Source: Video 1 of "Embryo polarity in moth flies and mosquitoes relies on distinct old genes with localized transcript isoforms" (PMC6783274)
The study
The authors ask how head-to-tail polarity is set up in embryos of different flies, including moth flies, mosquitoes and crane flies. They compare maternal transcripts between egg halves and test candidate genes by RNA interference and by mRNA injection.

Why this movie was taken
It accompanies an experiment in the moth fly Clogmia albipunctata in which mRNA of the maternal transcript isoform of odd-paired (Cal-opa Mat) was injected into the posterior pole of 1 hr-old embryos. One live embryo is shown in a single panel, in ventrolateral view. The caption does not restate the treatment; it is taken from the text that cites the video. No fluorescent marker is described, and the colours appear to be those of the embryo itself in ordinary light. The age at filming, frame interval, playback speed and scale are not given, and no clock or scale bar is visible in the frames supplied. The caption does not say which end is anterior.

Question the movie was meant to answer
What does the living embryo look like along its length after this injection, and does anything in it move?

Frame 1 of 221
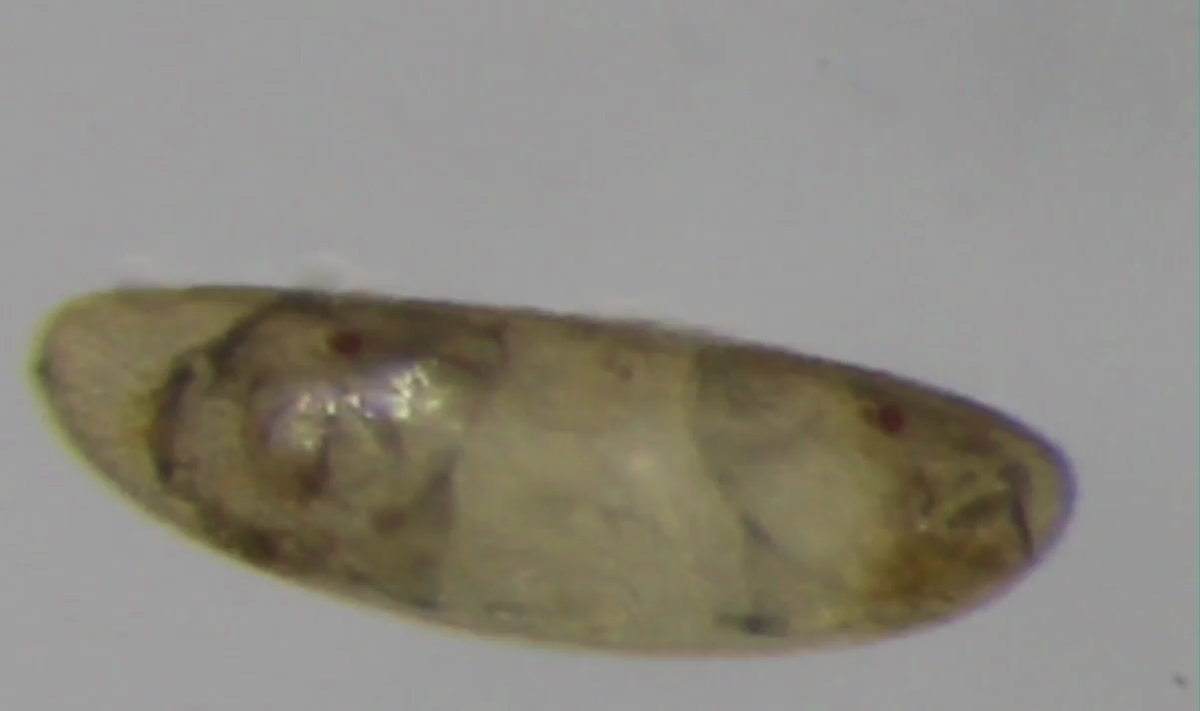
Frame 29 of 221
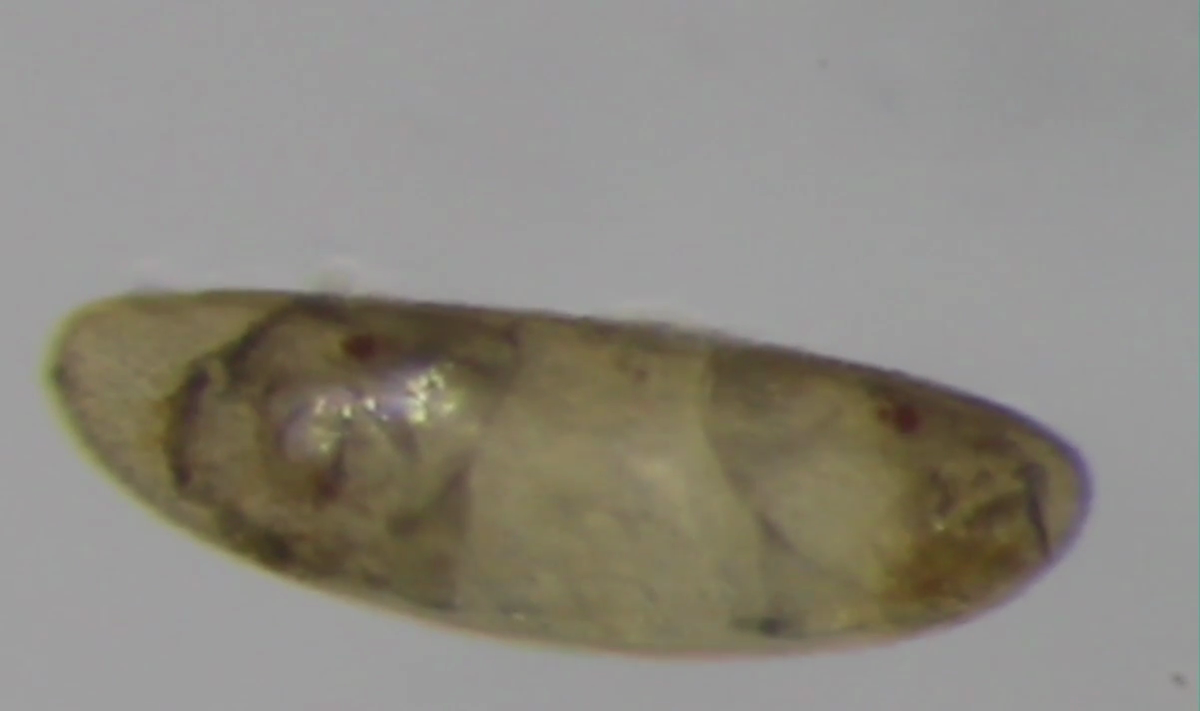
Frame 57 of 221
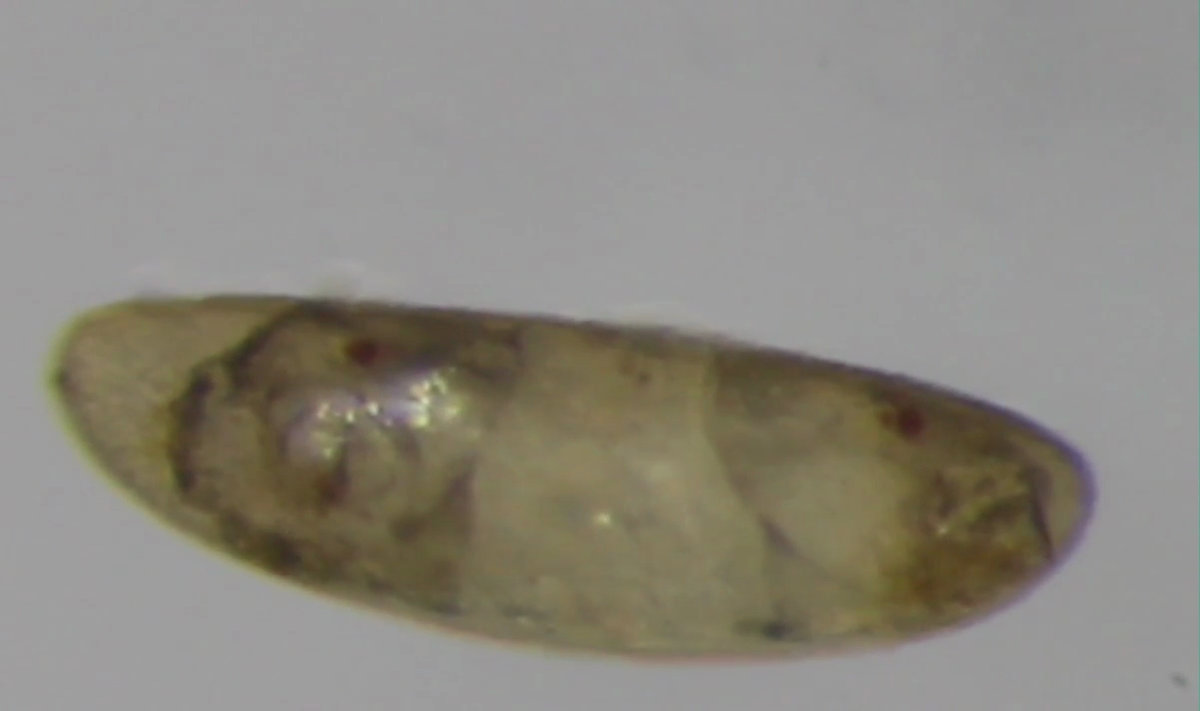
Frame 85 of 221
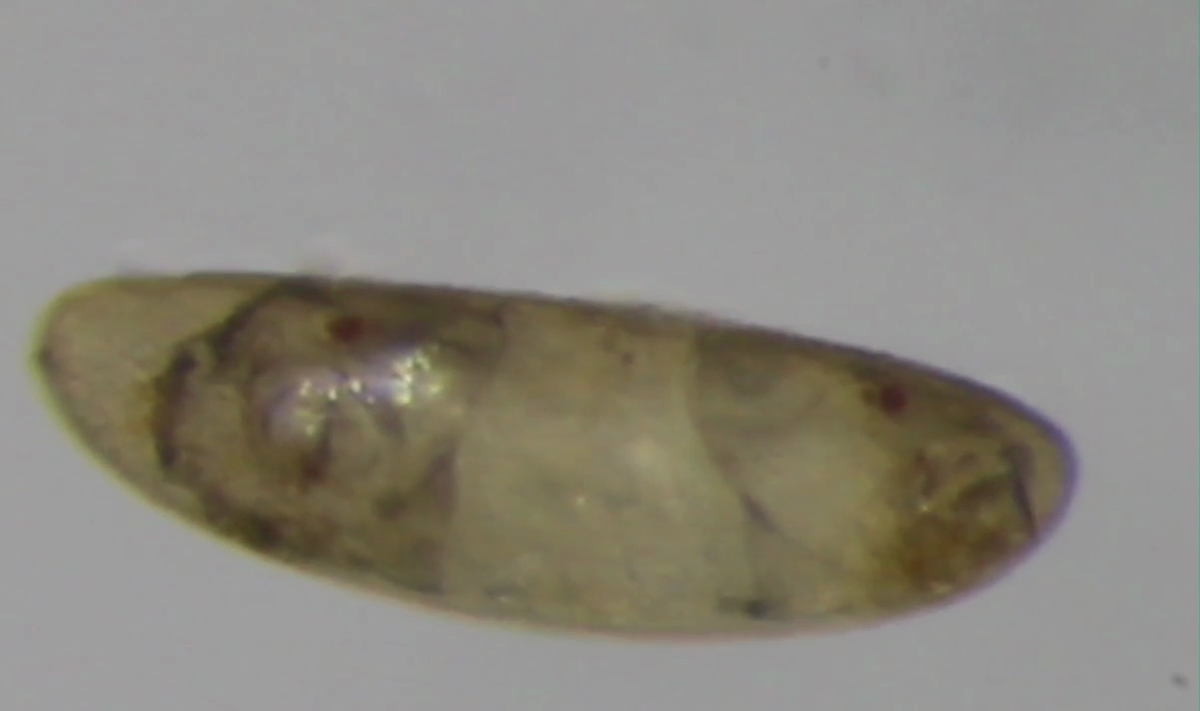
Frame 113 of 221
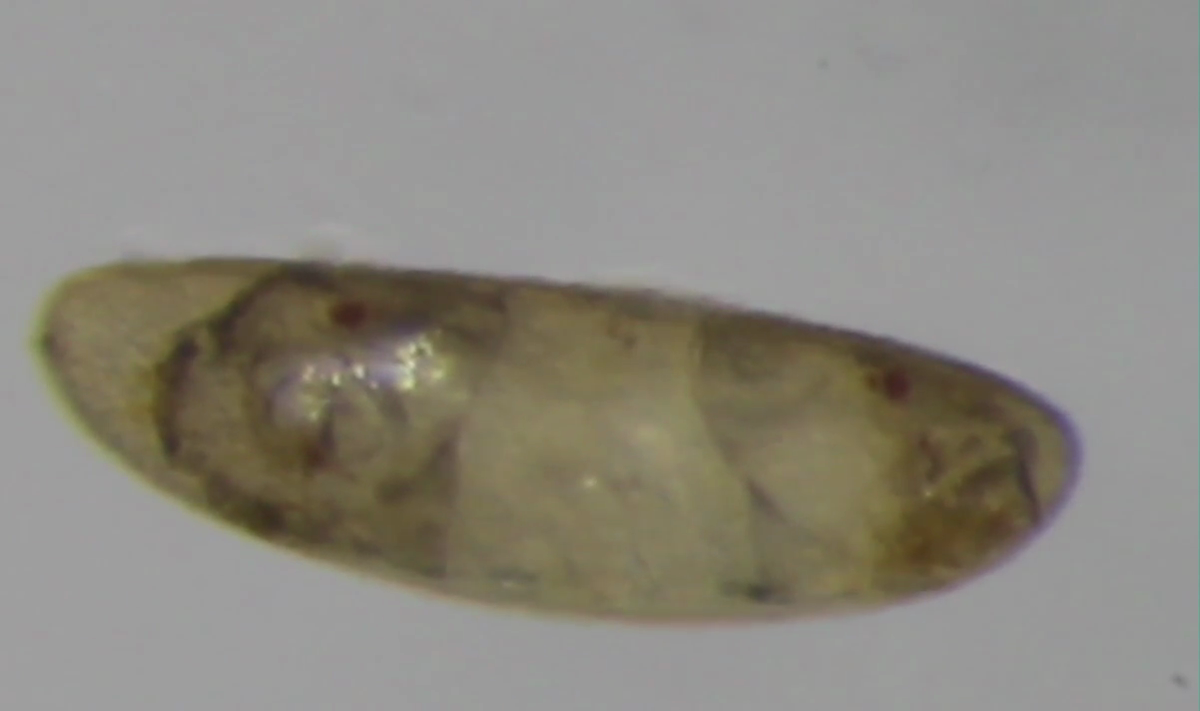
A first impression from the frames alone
Both heads of a two-headed embryo differentiate as far as moving tissue. Frames show an eyespot and dark head-like structures in both halves and no recognisable tail. The notes record local there-and-back movements in each half that its eyespot and the shell do not share. Normal flies have one head. It is inference that the movement is muscle and that the induced end therefore made a working head rather than only head cuticle. The evidence is strong for the pole-filling head (many strokes) and thinner for the other (two small strokes of roughly 0.4% of egg length).

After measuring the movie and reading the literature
Both heads of a two-headed fly embryo move
In one moth fly embryo made to grow a head at each end, dark tissue moved and returned in both heads (2 of 2) while both eyespots stayed still, so the induced head, whichever it is, contains tissue that moves, although what drives the movement was not tested.

What cannot be tested comes first: there is no muscle or nerve stain, no clock, no marked injection pole and no filmed control, and this is one embryo. What follows concerns movement, not its cause.

A moth fly egg given maternal odd-paired message at its rear pole can form a head at each end. The source paper shows this by a doubled head-gene pattern, eyespots at both ends, and a larval skin with labrum and antennae at both ends. The first reader asked whether the second head also moves.

It does: moving tissue is present in 2 of 2 heads. The embryo drifts about 80 pixels and turns about 2.3 degrees, so both were removed. Strong fast change then lies in the amber tissue of the right head, a dark knob at the edge of the left head, and one blinking spot in the yolky middle; 0 of 526 other tiles pass the same threshold, and 19 pass a much lower one.

The left knob makes two strokes, at frames 50-56 and 199-206, and a weak one near 166. Each full stroke rises, holds and returns, shifting about 3 pixels or 0.3% of embryo length, six to seven times tracking noise, while the left eyespot shifts under 0.3 pixel. The two change patterns correlate at 0.96; 23 placebo windows reach at most 0.55. The right amber tissue has eight peaks over about 10 pixels, and the eyespots none.

Some measurements cut the other way. The left cuticle shifts about 1 pixel in the strokes, the strokes differ in direction, the right pole bar and a trunk spot show some residual motion, duplicate frames sharpen some right-head steps, and the middle spot changes without known cause.

Muscle is the likeliest cause, since normal fly embryos move before hatching, but it is inferred. Gut muscle is a live alternative. Drag by the other head is unlikely: during the left strokes 0 of 61 amber tiles and 1 of 271 middle tiles change beyond placebo. Nerves, mouthpart use and a 'working head' are untested, so the interpretation is only partly supported.

The induced head is unlabelled. Fig. 2C puts the clear polar gap at the posterior end, which hints that the quieter left head is the induced one. As both move, the claim stands either way.

The paper reports the two heads and offers the video; the passages I read describe no movement. The caption's cited cuticle figure is a set of bar charts. This is an unremarked, rather expected extension of a reported result. Filming siblings with a clock and a marked pole, then staining muscle and nerve, would settle it.

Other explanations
1. Gut or other visceral muscle instead of head muscle (about 20%). For: amber tissue is unidentified and deforms. Against: the left knob lies at the surface and its strokes are held.

2. Passive drag of the left head by the right (about 7%). For: one shared body. Against: in the two left strokes 0/61 amber and 1/271 middle tiles change beyond placebo; right-head energy is below its mean of 0.972 in both (0.907, 0.824; pooled 0.868, circular-shift p = 0.04 on the low side, one of two tails). Two strokes cannot show independence.

3. Non-muscle yolk or fluid flow (about 8%). For: the blinking middle spot. Against: repeated return to one shape.

4. Drift, rotation, focus, codec or duplicate frames (under 3%). For: residual motion at the right pole bar and trunk spot. Against: placebo and colour-channel tests.

5. One end is not a head (about 2-3%). Against: an eyespot at each end here; Fig. 2C and Fig. 2-supplement 4.

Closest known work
Nearest paper opened: PMC6783274 (the source; passages and figures). Same: this embryo, two heads with eyespots and cuticle. Left as new: that tissue in both heads moves, with numbers, in 1 embryo.

PMC11175612 (opened, passages): normal Drosophila embryos show disorganised 'myogenic' movement, then rhythmic bursts, before hatching. Same kind of movement; different species, one normal head.

PMC13446688 (opened, passages): cites the Clogmia bicephalic phenotype; no movement of double heads found; its S1-S2 movies concern zelda.

PMC4529123 (abstract in search only, a check, not opened): mouth-hook, head and pharynx motor neurons of normal Drosophila larvae. PMC4355411 (abstract only, checks, not opened): double abdomens in flies.

Leads from memory, untested: bicoid mRNA injections and midge double cephalons, not returned by searches.

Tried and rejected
Translation-only registration made the shell and right end appear to move; rotation was the cause. Dense patch tracking lost the right end and was dropped. The middle spot does not follow either head (r = 0.04, -0.01); it may be a glinting granule and warns that brightness change alone is not muscle. Alternation of the heads was considered (p = 0.04, one of two tails) and not claimed on two strokes. My first single null triplet (-0.39 to -0.50) was too weak and was replaced by 23 placebo windows. 'The middle stays still' was narrowed: besides the blinking spot, 8/271 middle tiles pass the lowest threshold and 1/271 changes in both strokes.

